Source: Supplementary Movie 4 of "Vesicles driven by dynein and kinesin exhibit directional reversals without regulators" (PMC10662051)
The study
The authors rebuild vesicle transport outside cells, from purified motor proteins (a dynein-dynactin-BICD2 complex, and the kinesin-3 KIF16B), artificial lipid vesicles and microtubules fixed to glass. They test how vesicles behave with one motor type or with both.

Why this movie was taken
It is a single-motor control. The vesicles were incubated with human KIF16B only (25 nM in the standard assay), with no dynein complex, then diluted in imaging buffer containing ATP. KIF16B binds the lipid PI3P in the vesicle membrane. Orange: fluorescent lipid in the vesicles (about 130 nm across on average, so most appear as blurred spots); the motors themselves are not visible. Cyan: rhodamine-labelled microtubule made from pig brain tubulin. Its brighter segment, at the left, marks the minus end. Single-panel TIRF microscopy. The printed clock runs from 0 to 75 s over 188 frames, about 0.4 s per frame; the movie plays 6x faster than real time. Scale bar 5 µm.

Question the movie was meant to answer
How do vesicles carrying only KIF16B behave on a polarity-marked microtubule: do they move, in which direction, and how steadily?

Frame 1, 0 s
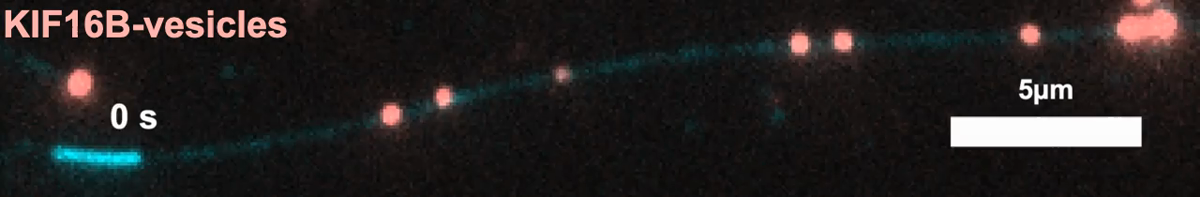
KIF16B is a kinesin-3 that, in cells, carries early endosomes toward microtubule plus ends. Its PX domain grips PI3P in the membrane, while its motor domains use ATP to step along the tubulin lattice. Other work suggests that kinesin-3 motors become highly processive when they pair up, which membrane binding may favour. Here that machinery is reduced to PI3P vesicles, KIF16B, ATP and a glass-fixed microtubule. With no dynein to pull the other way, any directed runs should reflect KIF16B alone, and the bright minus-end segment lets us read their direction. Several motors probably share each vesicle, but their number cannot be seen.

At time zero, six separate vesicles already sit along the microtubule, spread over its middle and distal stretches, so the cargo is evidently engaging the track, presumably through KIF16B. Their unequal brightness probably reflects differences in vesicle size or lipid content. A bright cluster of several vesicles lies far from the minus-end seed, at or near the plus end. Earlier plus-end-directed runs that ended without detachment could have built it, but vesicle aggregation or sticking to the glass could too. Another vesicle near the minus end lies off this microtubule. A single frame cannot tell moving vesicles from stalled ones.

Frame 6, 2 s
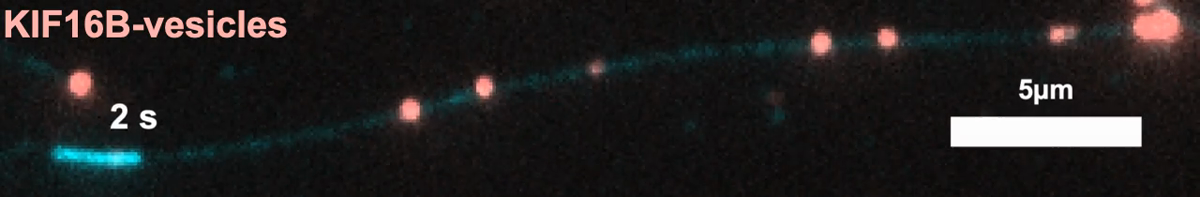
KIF16B is hauling all six separate vesicles toward the plus end. Each moves away from the bright minus-end segment with no clear reversal, while that segment and the vesicle off the track stay put, so this is not drift. Averaged over about 2 s, they cover roughly 0.5 to 1.2 µm, or 0.25 to 0.6 µm/s.

The pace is uneven. Of the middle pair, the trailing vesicle slows as it goes, while the leading one waits briefly and then runs at about 0.7 µm/s, so their gap widens. Different numbers of engaged motors, drag between motors on one membrane, or local lattice obstacles could explain this.

The near side of the distal cluster also advances and packs against a nearly stationary far side, which supports build-up by plus-end runs. Another vesicle touches down mid-track for a single frame, probably a diffusive encounter without capture. By contrast, a faint vesicle binds on the minus-end segment itself at about 1.6 s and has already moved about 0.4 µm plus-endward by 2 s. The vesicle nearest the cluster gains a dimmer companion just ahead and dims as it does so, which favours a partner separating from it over a new arrival.

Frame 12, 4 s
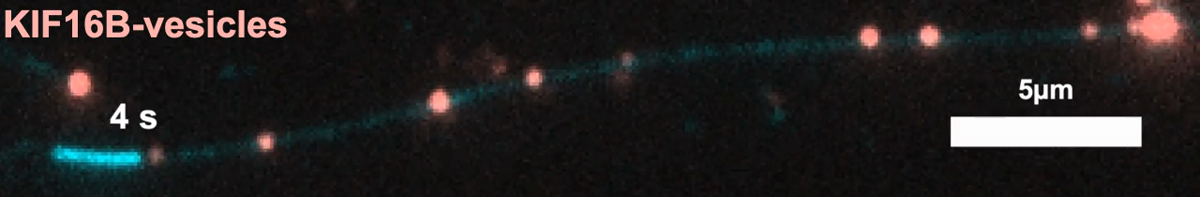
KIF16B keeps walking every vesicle toward the plus end without a clear reversal, but in phases of different speed. The rearmost vesicle of the original six advances steadily at about 0.3 µm/s. The one ahead of it holds a similar pace, then speeds up to nearly 0.8 µm/s. Further along, the trailing vesicle of the pair approaching the cluster stalls for about 0.8 s, then resumes at about 0.8 µm/s and closes on its partner. It pauses without leaving the track, so at least one motor probably keeps hold while a lattice obstacle or poorly coordinated motors halt progress.

The dimmer companion near the plus end proves to be a separate vesicle: it pulls ahead at about 0.8 µm/s and reaches the cluster, direct evidence that runs feed it. The vesicle it leaves behind keeps dimming, so the two had probably been travelling together.

Loading continues too. The faint vesicle bound to the minus-end segment walks along it, waits for about 0.8 s near its inner edge, and crosses onto the dim lattice by 4 s, so the brighter tubulin is no barrier to KIF16B. Another vesicle appears about 3 µm beyond the segment; whether that one is captured is not yet clear.

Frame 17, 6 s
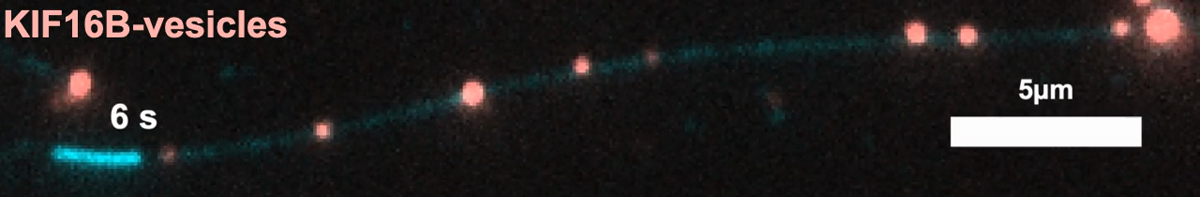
KIF16B goes on driving every established vesicle toward the plus end without a clear reversal, each at its own pace. The vesicle that appeared about 3 µm beyond the minus-end segment is evidently captured: now second from the minus end, it is fastest, covering about 1.5 µm (roughly 0.75 µm/s), while the large bright one ahead of it holds a steady 0.4 to 0.45 µm/s. The faint mid-track vesicle, one of the original six, advances at only about 0.3 µm/s. The slowest of these runners is thus the dimmest, so cargo size alone does not set speed. Viscous drag on vesicles this small should be tiny beside a kinesin's force, so motor coordination or lattice obstacles are likelier causes.

The newcomer just past the minus-end segment moves about 0.4 µm, then stalls for over a second but stays attached; its slight backward shift is too small to call a reversal.

The pair approaching the cluster changes spacing as one partner, then the other, speeds up, so they move independently. At the cluster, the earlier arrival merges into the mass; packing and membrane fusion cannot be distinguished here.

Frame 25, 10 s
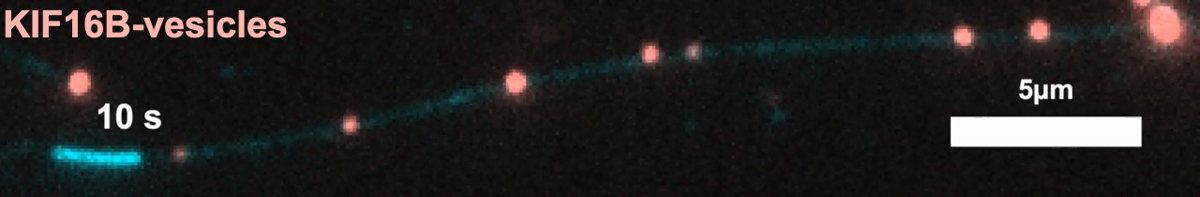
KIF16B still moves every vesicle only toward the plus end, but most now clearly alternate between runs and pauses. The vesicle trailing the faint mid-track one covers about 1.9 µm at roughly 0.7 µm/s, halving their gap, then halts about 1 µm behind it; the faint one had itself paused for over a second at about 7 to 8 s. The rear vesicle of the distal pair sprints at about 0.8 µm/s, then stalls for over a second while its partner runs ahead at a similar pace. The large bright vesicle is the exception, advancing without a clear stop at 0.3 to 0.4 µm/s. Small backward shifts during the stalls are within position jitter, so they are not reversals.

Near the minus end, the stalled newcomer stays attached and only starts moving again at the very end; the next vesicle pauses for about 2 s, then resumes. Neighbours stop at different times and places, arguing against a global cause such as ATP loss. Local lattice defects or motors briefly out of step are likelier, with at least one motor probably holding on.

Another vesicle reaches and joins the cluster by about 8 s. A vesicle that appears beside the track for one frame is not captured.

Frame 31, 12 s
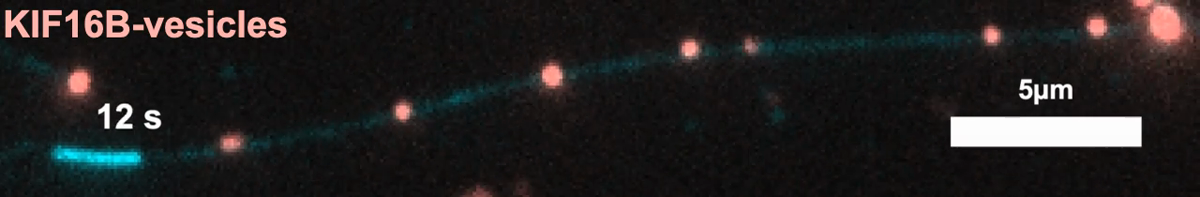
KIF16B continues to carry all the vesicles plus-endward with no clear reversal, and a new encounter near the minus end ends in capture. A vesicle lands about 1 µm ahead of the newcomer as that one restarts, advances roughly 0.4 µm and then stalls. The newcomer follows at about 0.5 µm/s, catches up, and by 12 s the two form a single stationary spot. The leader stopped before contact, so collision did not cause its stall; the follower is probably held up behind it, or at the same obstacle. Overlap, tethering and fusion look alike at this resolution.

The faint mid-track vesicle now averages about 0.6 µm/s, twice its earlier pace. Speed is therefore not fixed for each cargo, which favours changing motor engagement or local lattice conditions over size. Its follower pauses another 0.8 s, then runs at a similar speed. Of the distal pair, the leader moves steadily at about 0.6 µm/s toward the cluster while its partner manages only half that.

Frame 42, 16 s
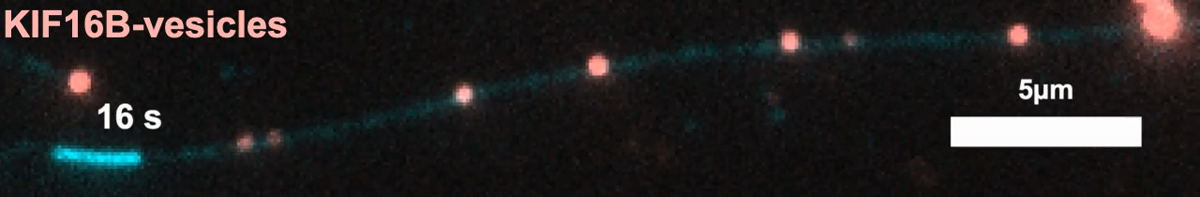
KIF16B keeps every vesicle moving plus-endward or holding on, with no clear reversal, and the minus-end pair now comes apart. Their joint spot creeps about 0.2 µm, stretches from about 14 s, then resolves into two vesicles roughly 0.8 µm apart, so they had not fused. The vesicle in front is now the dim one and the brighter one lags, the reverse of their order and brightness before contact. The dim vesicle that came from behind has thus probably passed the stalled one and goes on at about 0.35 µm/s, while the bright one barely moves although its path is clear. That argues against the bright vesicle having blocked the other. Because one vesicle leaves the shared site while the other stays, the stalled vesicle's own motor state is likelier than an obstacle across the whole track; a route along other protofilaments would allow passing.

The leading distal vesicle speeds up to nearly 0.9 µm/s, reaches the cluster at about 14 s and is no longer resolved, probably packed in. Its partner advances 0.7 µm, then stalls for about 2.5 s but stays attached. The faint mid-track vesicle and its brighter follower both average about 0.6 µm/s, but sprint at different moments. The large bright vesicle slows to about 0.1 µm/s for a second before picking up, so pausing affects bright and faint cargo alike.

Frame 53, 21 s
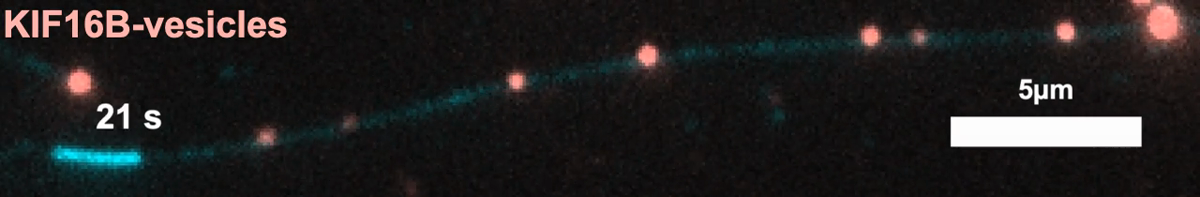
KIF16B keeps every vesicle moving plus-endward with no clear reversal, and the two near the minus end now point to what limits speed. The leader runs about 2 µm at 0.45 µm/s, whereas the follower creeps only 0.55 µm over the stretch its leader has just crossed. A single lattice defect would hold it at one point, so this favours the vesicle's own motors, perhaps few engaged or some dragging on the others; pauses too brief to resolve remain possible.

Mid-track, the faint vesicle pulls ahead, then slows to about 0.25 µm/s as its brighter follower accelerates from a similar pace to roughly 0.6 µm/s, closing their gap to 1.3 µm. The distal vesicle creeps for about 2 s, then runs toward the cluster at nearly 0.5 µm/s, so slow phases are recoverable. The large bright vesicle holds a steady 0.3 µm/s.

Another vesicle appears smeared beside the track for one frame, without capture. The cluster becomes more compact, through rearrangement or loss of vesicles.

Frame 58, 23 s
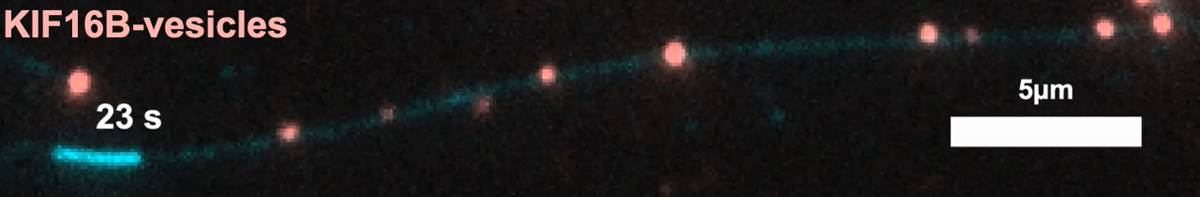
KIF16B keeps all the established vesicles moving plus-endward, while much of the distal cluster abruptly lets go. At about 22 s it shrinks to one vesicle-sized spot within a single 0.4 s step, losing over half its signal. Photobleaching would rarely be so sudden; release into solution is likelier, perhaps of several vesicles stuck together, although the nearby image edge could hide a move out of view. A second dim filament is now visible passing close beside the spot, so a filament crossing as well as the track's end could have held cargo here. The cluster was therefore not all permanently fixed to the glass, and arrivals there can be lost.

The faint mid-track vesicle recovers to nearly 0.7 µm/s, with its brighter follower at about 0.75 µm/s. Their 1.3 µm gap is too wide for a plausible motor link. Truncated KIF16B dimers walked at 0.95 µm/s on average in other work (PMC9364601), so both approach, but do not quite reach, that single-motor pace. The distal vesicle waits briefly, runs at about 0.8 µm/s, then slows before reaching the cluster. Near the minus end, the creeping follower settles at 0.3 µm/s, while its leader pauses, then runs at about 0.6 µm/s. A faint vesicle appears beside the track between that leader and the next vesicle; its capture is unclear.

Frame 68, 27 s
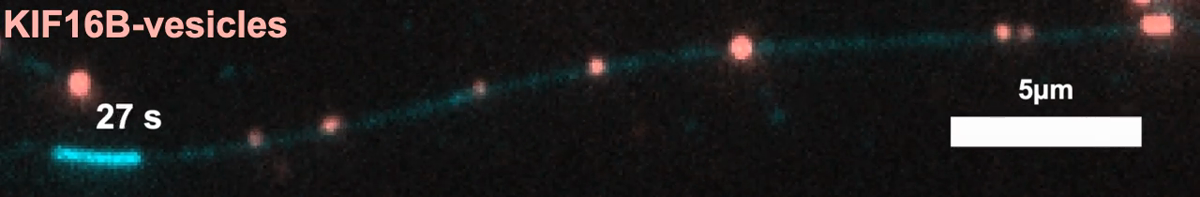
KIF16B captures another vesicle near the minus end while carrying every established runner plus-endward without a clear reversal. The new vesicle appears on the track at about 24 s, roughly 1.4 µm beyond the bright minus-end segment, and runs at once at nearly 0.6 µm/s. It was not seen creeping or waiting first, so its motors were probably already active when it bound. The faint vesicle left unresolved at 23 s is gone by the next view, so that encounter failed.

The creeping vesicle ahead of the newcomer still averages 0.3 µm/s, so the newcomer gains on it, while its own former leader runs at about 0.65 µm/s. This persistent difference again favours motor state over a local block. The faint mid-track vesicle sprints, then creeps only about 0.25 µm in 2 s as its steadier follower closes the gap to 0.6 µm.

The distal vesicle waits, then runs at about 0.5 µm/s until it abuts and overlaps the stationary cluster remnant, so plus-end build-up resumes after the loss.

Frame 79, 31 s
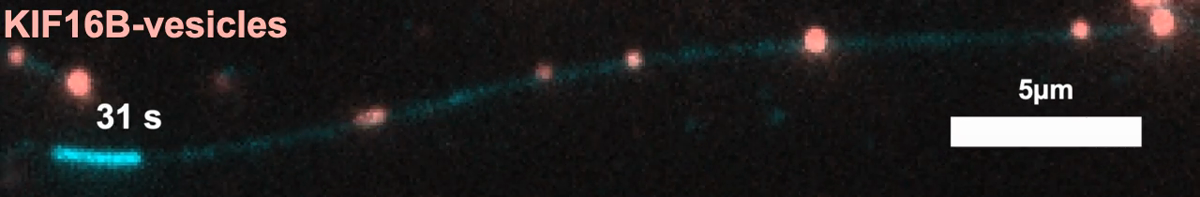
KIF16B keeps every vesicle moving plus-endward without reversal, and the large bright vesicle now shows that big cargo need not be slow. It creeps at about 0.15 µm/s until nearly 29 s, then runs at about 0.6 µm/s, a pace shared by many of the smaller vesicles. Its earlier slow phase therefore probably reflected motor engagement or the local lattice, not vesicle size.

The newcomer near the minus end runs steadily at nearly 0.7 µm/s, while the creeper holds just under 0.3 µm/s. Their 2 µm gap closes until they overlap; since the newcomer crosses the creeper's recent path at full pace, a fixed block there looks even less likely.

Further along, the faint vesicle stays put as its follower catches up by 28 s. A single spot then advances at about 0.45 µm/s: the two may travel together or have fused, or the faint one may have detached.

The distal arrival is no longer resolved from the cluster remnant, but the spot there stays clearly brighter than the remnant was before contact, which favours retention. Another vesicle enters along a neighbouring filament near the off-track vesicle, probably on a second microtubule of unknown polarity.

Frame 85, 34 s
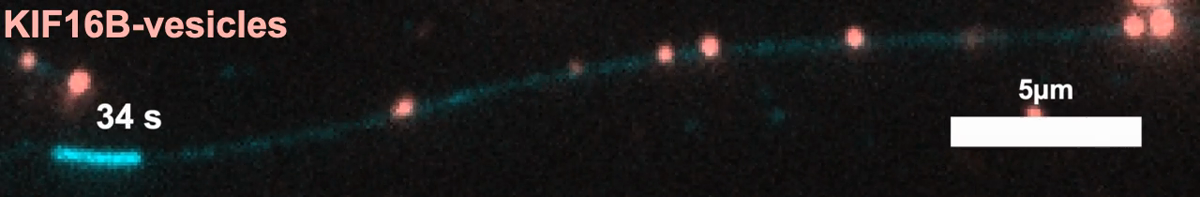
KIF16B continues to drive plus-end runs without a clear reversal on the marked track, and another capture shows how quickly transport can start. At about 33 s a bright vesicle lands mid-track, roughly 0.8 µm ahead of a runner, and advances at once at about 0.85 µm/s, while that runner holds 0.35 µm/s. The runner does not dim, so the newcomer more likely bound from solution than split from it.

Near the minus end, the newcomer and creeper close into one compact spot that moves at just under 0.4 µm/s, close to the creeper's pace, so the slower vesicle may be limiting the pair. The vesicle ahead waits about 0.8 s, then runs at 0.5 µm/s.

The large bright vesicle holds about 0.45 µm/s as its signal shrinks over a second or more. Photobleaching, movement away from the glass or loss of an attached vesicle could explain this, but transport is unaffected. The most distal runner speeds up to about 0.75 µm/s and reaches the cluster remnant's edge.

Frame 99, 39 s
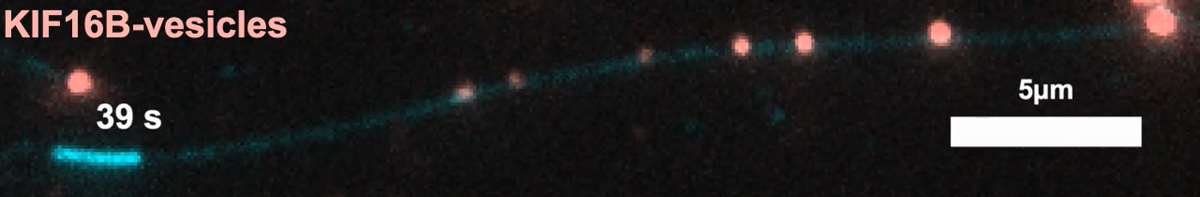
KIF16B keeps driving every vesicle on the marked track plus-endward without a clear reversal, and the compact pair nearest the minus end now separates, so those vesicles had not fused. They move together at about 0.35 µm/s, stretch apart near 37 s, then the dimmer one leaves at about 0.6 µm/s while the brighter continues at under 0.3 µm/s. Both pace and brightness match the vesicles before contact, when the dim newcomer came from behind the brighter creeper. The newcomer therefore probably overtook, perhaps along other protofilaments, keeping its own motor state throughout.

The vesicle captured at 33 s runs at nearly 0.75 µm/s, then almost stalls for 2 s but stays attached, while its follower advances steadily at 0.35 µm/s. The faint vesicle next behind that follower does the reverse, stalling at about 35 to 36 s and then speeding up to 0.5 µm/s.

The large bright vesicle regains signal, which argues against bleaching or cargo loss and favours changing distance from the glass. The distal arrival merges into a slightly larger cluster, suggesting retention. The vesicle on the neighbouring filament reaches the off-track vesicle and is no longer resolved.

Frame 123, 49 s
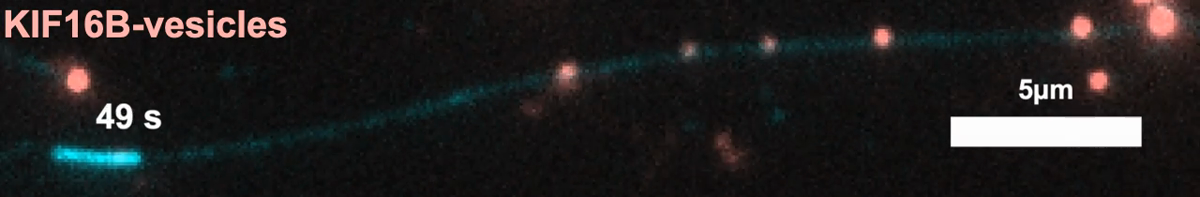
KIF16B still drives only net plus-end travel on the marked track, and a moving vesicle now meets a stalled one. The vesicle captured at 33 s stays essentially stationary until about 43 s, with a backward shift of roughly 0.2 µm that is too small to call a reversal. Its follower closes in at about 0.35 µm/s, and by 44 s they form a single large spot that advances at 0.4 µm/s. Nothing remains at the stall site. By about 45 s the spot has shrunk to the signal of one vesicle; it dims further near 47 s, then recovers only to that single-vesicle level, so one of the two has probably detached, while the later dip may be a change in height above the glass.

The creeper nearest the minus end holds nearly 0.3 µm/s while the vesicle ahead averages almost 0.5 µm/s, so slow stepping can persist for many seconds.

A vesicle landing off the track near the cluster stays put, probably stuck to glass, showing that vesicles here do not all drift. On the neighbouring filament, another vesicle runs to the off-track one at about 0.7 µm/s, suggesting that vesicle marks a filament end or obstacle.

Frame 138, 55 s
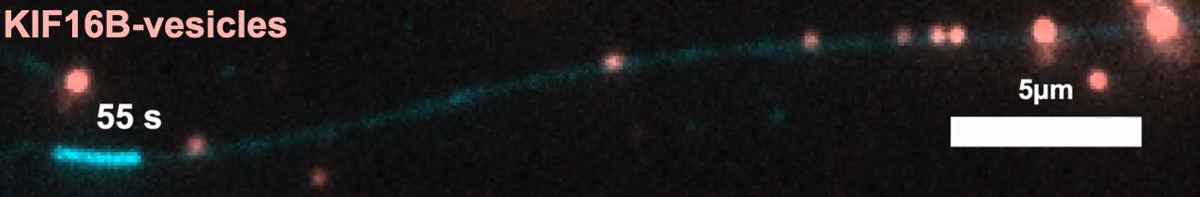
KIF16B continues to move every established vesicle plus-endward without a clear reversal, and three more vesicles are captured. One appears at about 52 s, only 0.5 µm behind a steady 0.33 µm/s runner, waits briefly, then advances at about 0.5 µm/s. The runner does not dim, so recruitment from solution is likelier than splitting. The next vesicle back, averaging nearly 0.6 µm/s, closes on them, so a queue forms because speeds differ.

On the minus-end segment, a faint vesicle covers about 0.7 µm plus-endward within a second near 49 s and is then lost, a run that ended early. At the segment's inner edge, another binds by 53 s and runs at nearly 0.7 µm/s. A brief contact at the segment's far end one frame earlier was probably separate, since linking them would need about 5 µm/s. The rearmost creeper falls to about 0.2 µm/s, again arguing for a lasting motor-state difference.

The most distal runner merges with the cluster by 54 s. A large vesicle then lands about 2.5 µm behind; the cluster still holds its new arrival, so this is not a backward run. It moves about 0.3 µm, too little to judge its pace.

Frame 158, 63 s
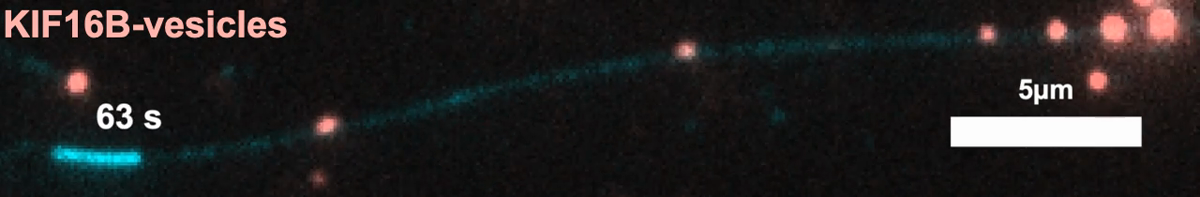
KIF16B moves every vesicle on the marked track plus-endward without a clear reversal, and queues now form where fast cargo catches slow cargo. The vesicle captured at 52 s stalls until about 57 s, while the dimmer runner behind reaches it and the two briefly form one spot. The brighter vesicle, probably the stalled one, then sprints at about 1 µm/s and joins the steady 0.35 µm/s runner ahead by 59 s; a brighter joint spot continues at about 0.3 µm/s, which favours retention of both. The dimmer vesicle, which had been running at about 0.55 µm/s, creeps on from the stall site at only about 0.25 µm/s, so its own motors or a local feature of the lattice may now hold it back. A further runner at nearly 0.6 µm/s catches it, and they become one spot by 63 s.

The large vesicle that landed before 55 s proves productively captured: it advances about 1.8 µm at 0.23 µm/s toward the cluster. The mid-track creeper keeps a similar pace.

Nearest the minus end, a vesicle runs at 0.6 µm/s, pauses near 60–62 s, then resumes. Another lands ahead of it at about 59 s, runs about 0.7 µm plus-endward at 0.9 µm/s, and is gone by 60.5 s, probably having detached.

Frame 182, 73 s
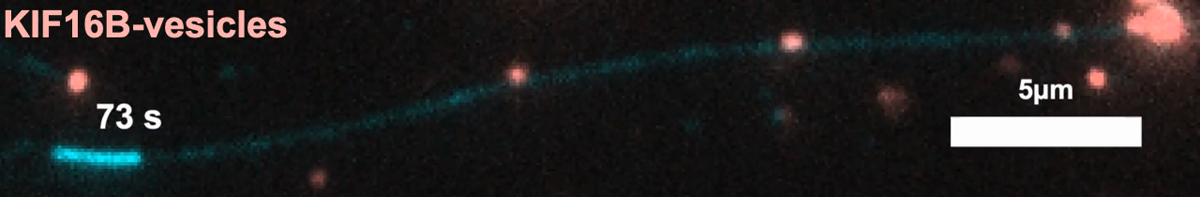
KIF16B still drives only plus-end travel with no clear reversal on the marked stretch of track, and both joint spots near the plus end now come apart, so neither pair had fused and all four vesicles had been retained. The rear pair resolves by about 64 s; its leader runs at about 0.45 µm/s while its partner almost stalls from 66 to 70 s, then resumes at nearly 0.3 µm/s. The pair ahead stretches at 66 s and splits by 68 s. Queued vesicles thus keep their own motor teams and pacing.

The large vesicle, slow until now, covers its last micron at roughly 0.55 µm/s and joins the cluster, which takes in further arrivals and brightens.

A bright vesicle bound at about 69 s runs at 0.9 to 1 µm/s but leaves the track by 72 s, so runs can also end before the plus end. The mid-track creeper holds nearly 0.3 µm/s. The vesicle nearest the minus end averages 0.5 µm/s and is abruptly brighter and longer from 65 to 70 s, so a second vesicle may ride with it, or it sits closer to the glass.

Behind the bright segment, a vesicle lands at 65 s on a dim filament and moves away from the segment at about 0.65 µm/s until it leaves view. If that filament is a short minus-end extension, this would be the one contrary run; a separate microtubule of other polarity seems likelier but is unproven.

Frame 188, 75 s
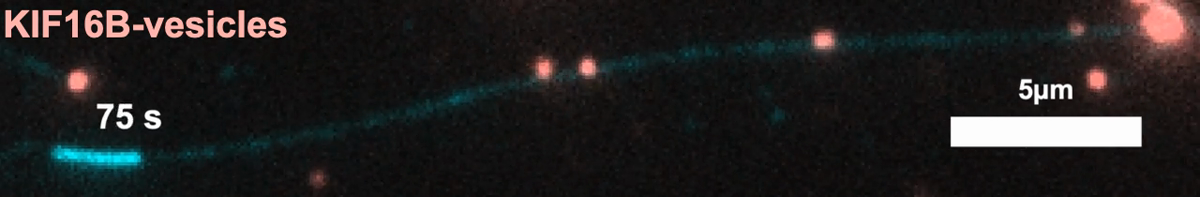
KIF16B keeps recruiting and releasing vesicles to the end, and every vesicle that travels on the marked track still goes plus-endward. At about 74 s a vesicle lands roughly 0.9 µm ahead of the runner nearest the minus end and advances at once at about 0.45 µm/s. The runner does not dim as it appears, so recruitment from solution is likelier than splitting. The runner nearly halts, and its own spot broadens for about a second and then turns compact again. It had done the same earlier, at about 65 to 70 s, so a companion vesicle riding with it or a changing height above the glass is as likely as a brief new binding beside it.

Closer to the minus-end segment, a vesicle holds one spot on the track for about a second, then vanishes without advancing. Attachment alone therefore does not guarantee transport; its motors may not have engaged productively, or it stuck nonspecifically.

The mid-track creeper continues at about 0.35 µm/s, while the dim vesicle nearing the cluster slows to a near stall without reversing. Over the whole movie, KIF16B alone thus gives plus-end-directed but unsteady transport on the marked track, with pauses and detachments.

